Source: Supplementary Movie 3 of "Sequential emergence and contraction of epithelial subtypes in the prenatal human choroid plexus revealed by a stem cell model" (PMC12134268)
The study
The authors grow choroid plexus epithelial cells (dCPECs) from human pluripotent stem cells (mainly the H1 embryonic line) as adherent cultures on Matrigel, and follow their cilia, uptake and gene expression over time in culture. Their apical surfaces face the medium and carry multiple cilia.

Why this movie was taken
It is part of the live imaging of cilia at different culture ages. This culture is at 110 days in vitro; companion movies show 42 days. Single-panel, label-free DIC (no fluorescent marker), 60x objective, confocal microscope with CO2 and temperature control, focused on the apical surfaces of dCPEC islands. The red circle is the authors' annotation marking cilia within the focal plane; it is in the first frame but not the last. No drug treatment is mentioned. Acquisition was at 200 frames/s and playback is described as 1x; the interval between this file's 100 frames is not stated. No clock or scale bar.

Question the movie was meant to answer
Do the cilia on dCPECs of this age move, and if so, how?

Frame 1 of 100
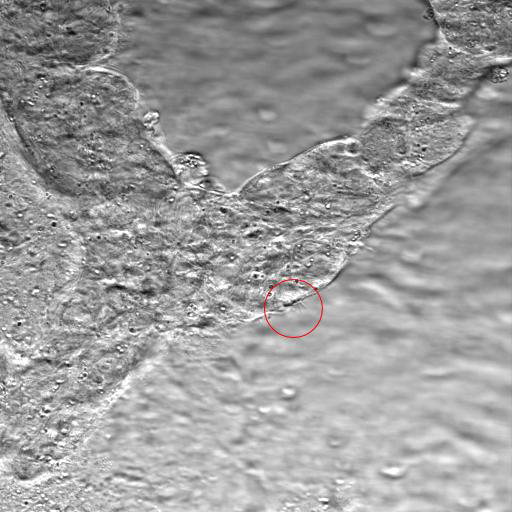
This is an epithelium built for secretion: choroid plexus cells make cerebrospinal fluid by driving ions and water across a tight-junction-sealed sheet, and each carries a tuft of cilia on its fluid-facing apical surface. These stem-cell-derived counterparts, at 110 days in vitro, have formed cohesive islands joined by bridges, with smooth, rounded borders bulging into the medium and granular, vesicle-dotted cell bodies packed so closely that individual cell boundaries are hard to pick out. Where the island's margin turns edge-on, inside the authors' circle, a small group of fine, short bristles projects from the cell surface into the medium; these are the cilia, visible without label because their refractive index differs from the fluid's. They splay out separately rather than lying flat.

Ciliary beating requires axonemal dynein arms to slide microtubule doublets. In mouse choroid plexus, many cilia have a 9+0 axoneme, motility is seen around birth and then largely lost, and sensory or signalling roles have been proposed. So the movie asks whether cilia at this culture age still beat, and whether any movement is a coordinated stroke, an irregular twitch or passive sway. A single frame shows that cilia are present and extended, but not whether they are motile.

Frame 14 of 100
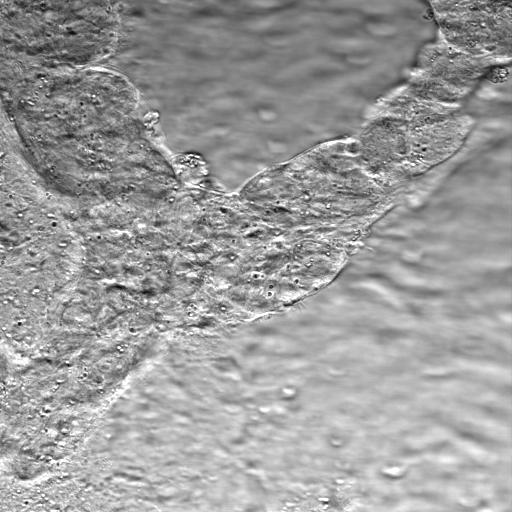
The cilia show no clear stroke over this interval. The small tuft stays rooted on the same stretch of the island's margin, its bristles still splayed into the medium at nearly the same angles. A faint flicker between frames is stronger in the tuft than in the margin beside it, but has no repeated sweep or shared direction. Vigorous dynein-driven beating should carry the tips through a wide arc, so this favours immotile or only weakly moving cilia. Passive sway of flexible shafts, or a very small twitch, could produce the flicker; the frame interval is unknown.

Elsewhere the change is slow. In the rounded, granule-filled body attached to the bridge, and in a granular cluster inside the neighbouring tissue, granules alter slightly in sharpness and outline while keeping their places. These changes build gradually rather than jittering from frame to frame, so they could be slow displacement of the tissue or a small change of its height relative to the focal plane. The epithelium keeps its borders and bridges, so the sheet is not contracting or migrating noticeably.

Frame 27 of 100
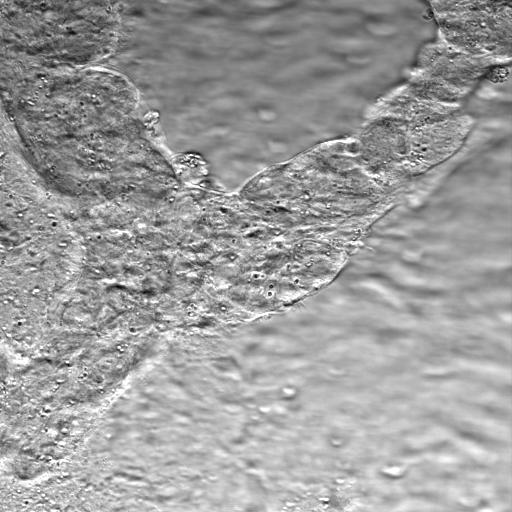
The epithelium is still holding its shape, and its cilia give no evidence of a sustained beat. The same few bristles stand on the island's lower margin at the same spacing and tilt, with only their outer parts slightly fainter against the medium. Gradual fading without sideways displacement suggests that they are leaving the thin focal plane rather than making a stroke and recovery. The faint flicker within the tuft continues without any rhythm, so passive sway or a very weak twitch remains possible.

The granules in the attached body and in the adjacent tissue continue the slow change begun earlier. Individual granules sharpen or dim close to their original places, and none travels across its compartment. A common, gradual course in separate cells is hard to explain by independent thermal shuffling or motor transport; a slow shift of the tissue relative to the focal plane is more likely. Faint, fine striations border the attached body; they could be surface projections or optical fringes, so I would not call them cilia.

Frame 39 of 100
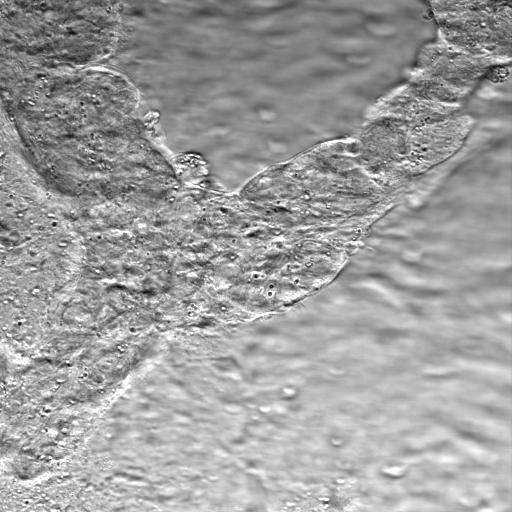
The cilia still show no sustained beat. The tuft on the island's lower margin remains rooted in place, with its main bristles still distinct and spaced as before. A slight flicker passes through the tuft, a little stronger than in the neighbouring margin, but it neither repeats at a regular interval nor moves the bristles by more than a few percent of their length. That is far from a power stroke and could be thermal bending of otherwise still cilia or a feeble, irregular twitch. The epithelial borders and bridges also stay put, giving no sign of contraction or of tissue being pulled along by ciliary force.

In the attached body, the large granules keep nearly the same places while the texture around them changes slowly. The cluster in the neighbouring tissue does likewise, its dark granules becoming more distinct without leaving their site. Both continue in the direction they were already changing rather than shuffling back and forth. The striations beneath the attached body have become fainter, strengthening the case against calling them stable cilia.

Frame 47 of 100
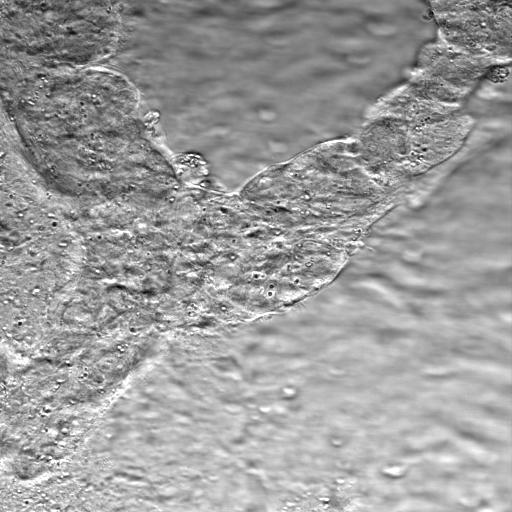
The epithelium stays essentially unchanged, and its cilia still show no stroke: along the lower margin, the ciliary tuft neither sweeps out nor returns beyond a faint, irregular flicker. In other multiciliated epithelia, motile cilia beat at roughly 10-40 Hz, with rat ependyma near 36 Hz at 37°C [PMC3555703]. If this file kept every frame of the 200 frames/s recording, these few frames would span about 0.4-1.6 beats at those rates, and the movie so far would cover at least two. The continued absence of a visible cycle therefore weighs against vigorous beating, though a small twitch or motion along the optical axis remains possible.

The granules of the attached body and of the cluster in the adjacent tissue show almost no change over this short interval. What little there is continues the earlier slow trend. The granules are thus neither being shuffled quickly within fluid-filled compartments nor being carried over a visible distance.

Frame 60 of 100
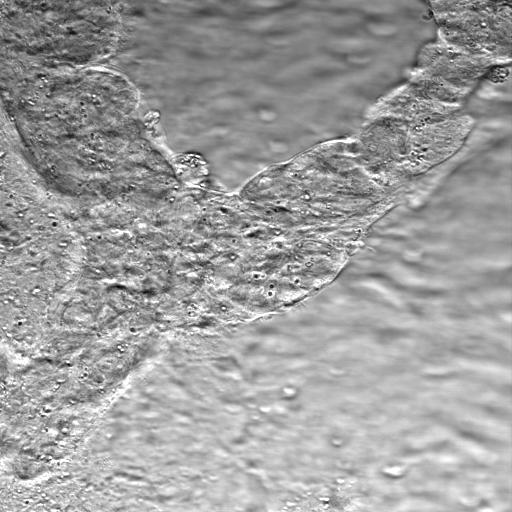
The cilia remain without a visible working stroke: the bristles on the island's lower margin keep their place and tilt, with only a faint flicker. The strongest flicker is one brief change near the middle of the interval; the whole picture also changes slightly then, so it cannot be called a twitch. If every frame of the 200 frames/s recording was kept, this interval lasts about 65 ms, roughly one beat at 10-20 Hz. A wide sweep should have shown, but a small twitch could still escape. The island margins sharpen and shift very slightly, without visible contraction.

Granules in the attached body and in the neighbouring tissue take another small step along the same slow course, their outlines altering while their positions hold. The margins change along the same course. A shared, one-way trend is not what independent Brownian particles would produce; slow movement of the tissue, or a change in its height relative to focus, explains it better. The movie cannot separate those two.

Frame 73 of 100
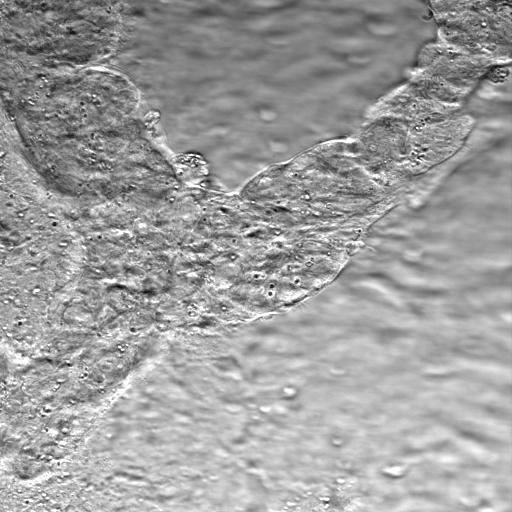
The cilia still produce no visible stroke. The bristles on the island's lower margin stay rooted, and their flicker has become weaker, now little more than that of the margin beside them. If every frame of the 200 frames/s recording was kept, the movie now spans about 0.36 s, enough for roughly four to seven beats at 10-20 Hz, so the case against vigorous beating is stronger than in any single interval. A rare twitch, or movement along the optical axis, is still possible. The blurred particles beyond the margin do not drift, but they may be stuck to the substrate, so they are a poor test for ciliary flow.

In the attached body, granules on the side nearest the bridge stand out differently, some now appearing as rings, probably as they shift in focus. Large granules opposite stay put and the outline holds. Similar gradual change in the neighbouring cells and along the island's margins suggests one slow shift of tissue or focus, rather than activity peculiar to this body.

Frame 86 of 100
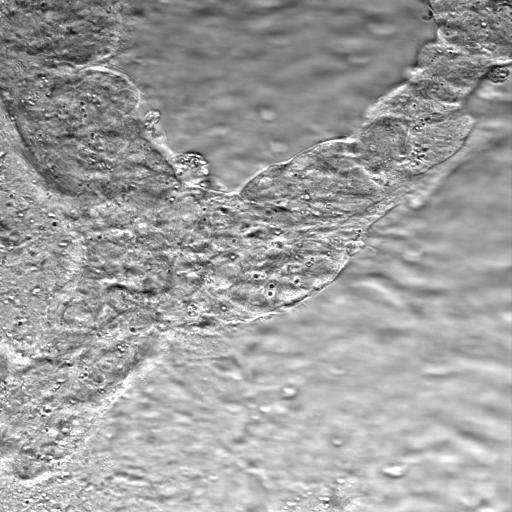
The cilia still show no working stroke. The fine bristles on the island's lower margin remain rooted and extended into the medium, their outer parts fainter than at the start but their bases and spacing unchanged. The remaining flicker does not build into a sweep and return. If every frame of the 200 frames/s recording was kept, about 0.43 s has now passed, so even cilia beating at only 5 Hz would have had time for about two cycles. That extends the case against regular, wide-arc beating to slower rhythms, but not against rare twitches. It also cannot tell whether these axonemes lack working dynein or are motile but quiet.

In the attached body, the ring-like granules nearest the bridge have lost definition, while the larger granules opposite and the outline barely change. This is another step in one direction, not a return to an earlier arrangement. On the island's upper margin, a gentle swelling of the contour has also become steadily more distinct, probably as that edge came into focus, although slow bulging of the surface would look similar.

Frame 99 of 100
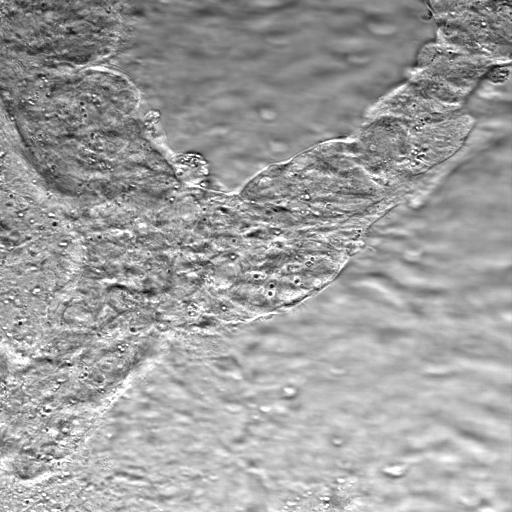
The cilia end the movie as they began, without a working stroke: the short bristles on the island's lower margin stay rooted, fainter at their tips but not swept to either side. This argument does not depend wholly on the frame rate, because wide-arc beating sampled slowly should still catch cilia in scattered positions, unless sampling happened to match the beat. At 200 frames/s the whole file would cover only about 0.5 s, so rare twitches remain untested. Largely immotile cilia at 110 days would fit the loss of motility known after birth in mouse choroid plexus [PMC4325912], but the cause, whether axoneme structure or inactive dynein, is not visible.

Granules in the attached body now look like short bands where rings had been, and the cluster in the neighbouring tissue keeps its site. Both have changed steadily in one direction since the start, in step with the island's margins. A slow shift of tissue or focus is therefore the likeliest source of the change, and there is no good evidence that these granules were jostling or being transported.

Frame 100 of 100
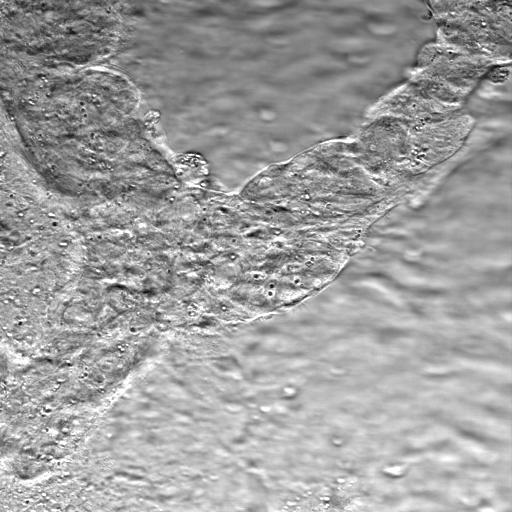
The system did not visibly change over this last single-frame step. The cilia on the island's lower margin keep the same short, splayed outline, and the epithelial border behind them holds still. If every frame was kept at 200 frames/s, the step lasts 5 ms, only 5-10% of a beat at 10-20 Hz, so this stillness adds little on its own. The case against regular, wide-arc beating rests on the whole series, and only for the few cilia in focus here.

In the small granular body beside the epithelial border, the short bands seen a frame earlier persist almost unchanged. Their arrangement carries over from one frame to the next, so the change across longer intervals is real and gradual rather than image noise. That smoothness argues against rapid thermal jostling in fluid; slow displacement or a slow change of focus remains possible.

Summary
Choroid plexus epithelium secretes cerebrospinal fluid across a sealed sheet whose fluid-facing surface bears tufts of cilia. Here the 110-day cells hold a connected network of islands throughout, without visible migration or coordinated contraction. A small ciliary tuft splays from the lower margin into the medium in frame 1 and is still there, on the same stretch of margin, in frame 100. Its bristles keep their spacing and tilt; their outer parts fade gradually.

Within the tuft there is a faint, irregular flicker, up to about twice that of the neighbouring margin until about frame 60 and weaker afterwards. It shifts the bristles by only a few percent of their visible length.

The larger change is slow and shared. Granules in a small attached body, a granular cluster in the adjacent tissue, and the island's margins all alter progressively in one direction, most strongly toward the bridge. A gradual shift of tissue or focus is the likeliest cause. No clock is shown; if all frames of the 200 frames/s recording were kept, the file spans about 0.5 s.

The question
The few cilia in focus show little or no movement. There was no repeated sweep and return, no preferred rhythm, no shared direction and no wave along the margin, and the bristles were not caught in scattered stroke positions. This argues against regular, wide-arc beating. The residual flicker could be passive thermal sway or very weak, irregular twitching, and the movie cannot tell them apart. Rare twitches, motion along the optical axis, and beating of cilia elsewhere on the apical surface remain possible.

In the 42-day companion movies, cilia plainly change position between images 20 ms apart, so this kind of imaging does reveal movement when it is present. The contrast fits less motility at the greater age, as in mouse choroid plexus, where motility peaks at birth and is then lost [PMC4325912]. It rests on one field of a few cilia here, and does not show whether the axonemes changed or dynein was inactive.

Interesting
The flicker is concentrated in the tuft rather than the neighbouring margin. It may be the thermal bending expected of thin, flexible shafts, or a remnant of dynein activity. I am confident that it exceeds the neighbouring margin's, but not of its cause. Longer recording at a known frame rate, with and without ATP depletion or a dynein inhibitor, would separate the two.

The attached granular body could be a dying or extruded cell, or a fragment being shed; choroid plexus is known to release aposomes by apocrine secretion [PMC12269182]. Its identity is uncertain. Its granules change steadily rather than jittering, so their motion says little about whether it is alive. In the 42-day movies, granules do show changes more like confined jostling. Annexin V, a viability dye and z-stacks would help.

A smooth swelling on the upper island margin becomes gradually more distinct, and a dark oval inclusion in the cell bordering the attached body gradually fades. Both were gradual changes, like those of the granules, so a change of focus is the simplest explanation. A bleb, an apocrine protrusion or an emptying vacuole cannot be excluded; confidence in any of these is low. Timestamped z-stacks with a membrane dye and a fluid-phase tracer would tell.

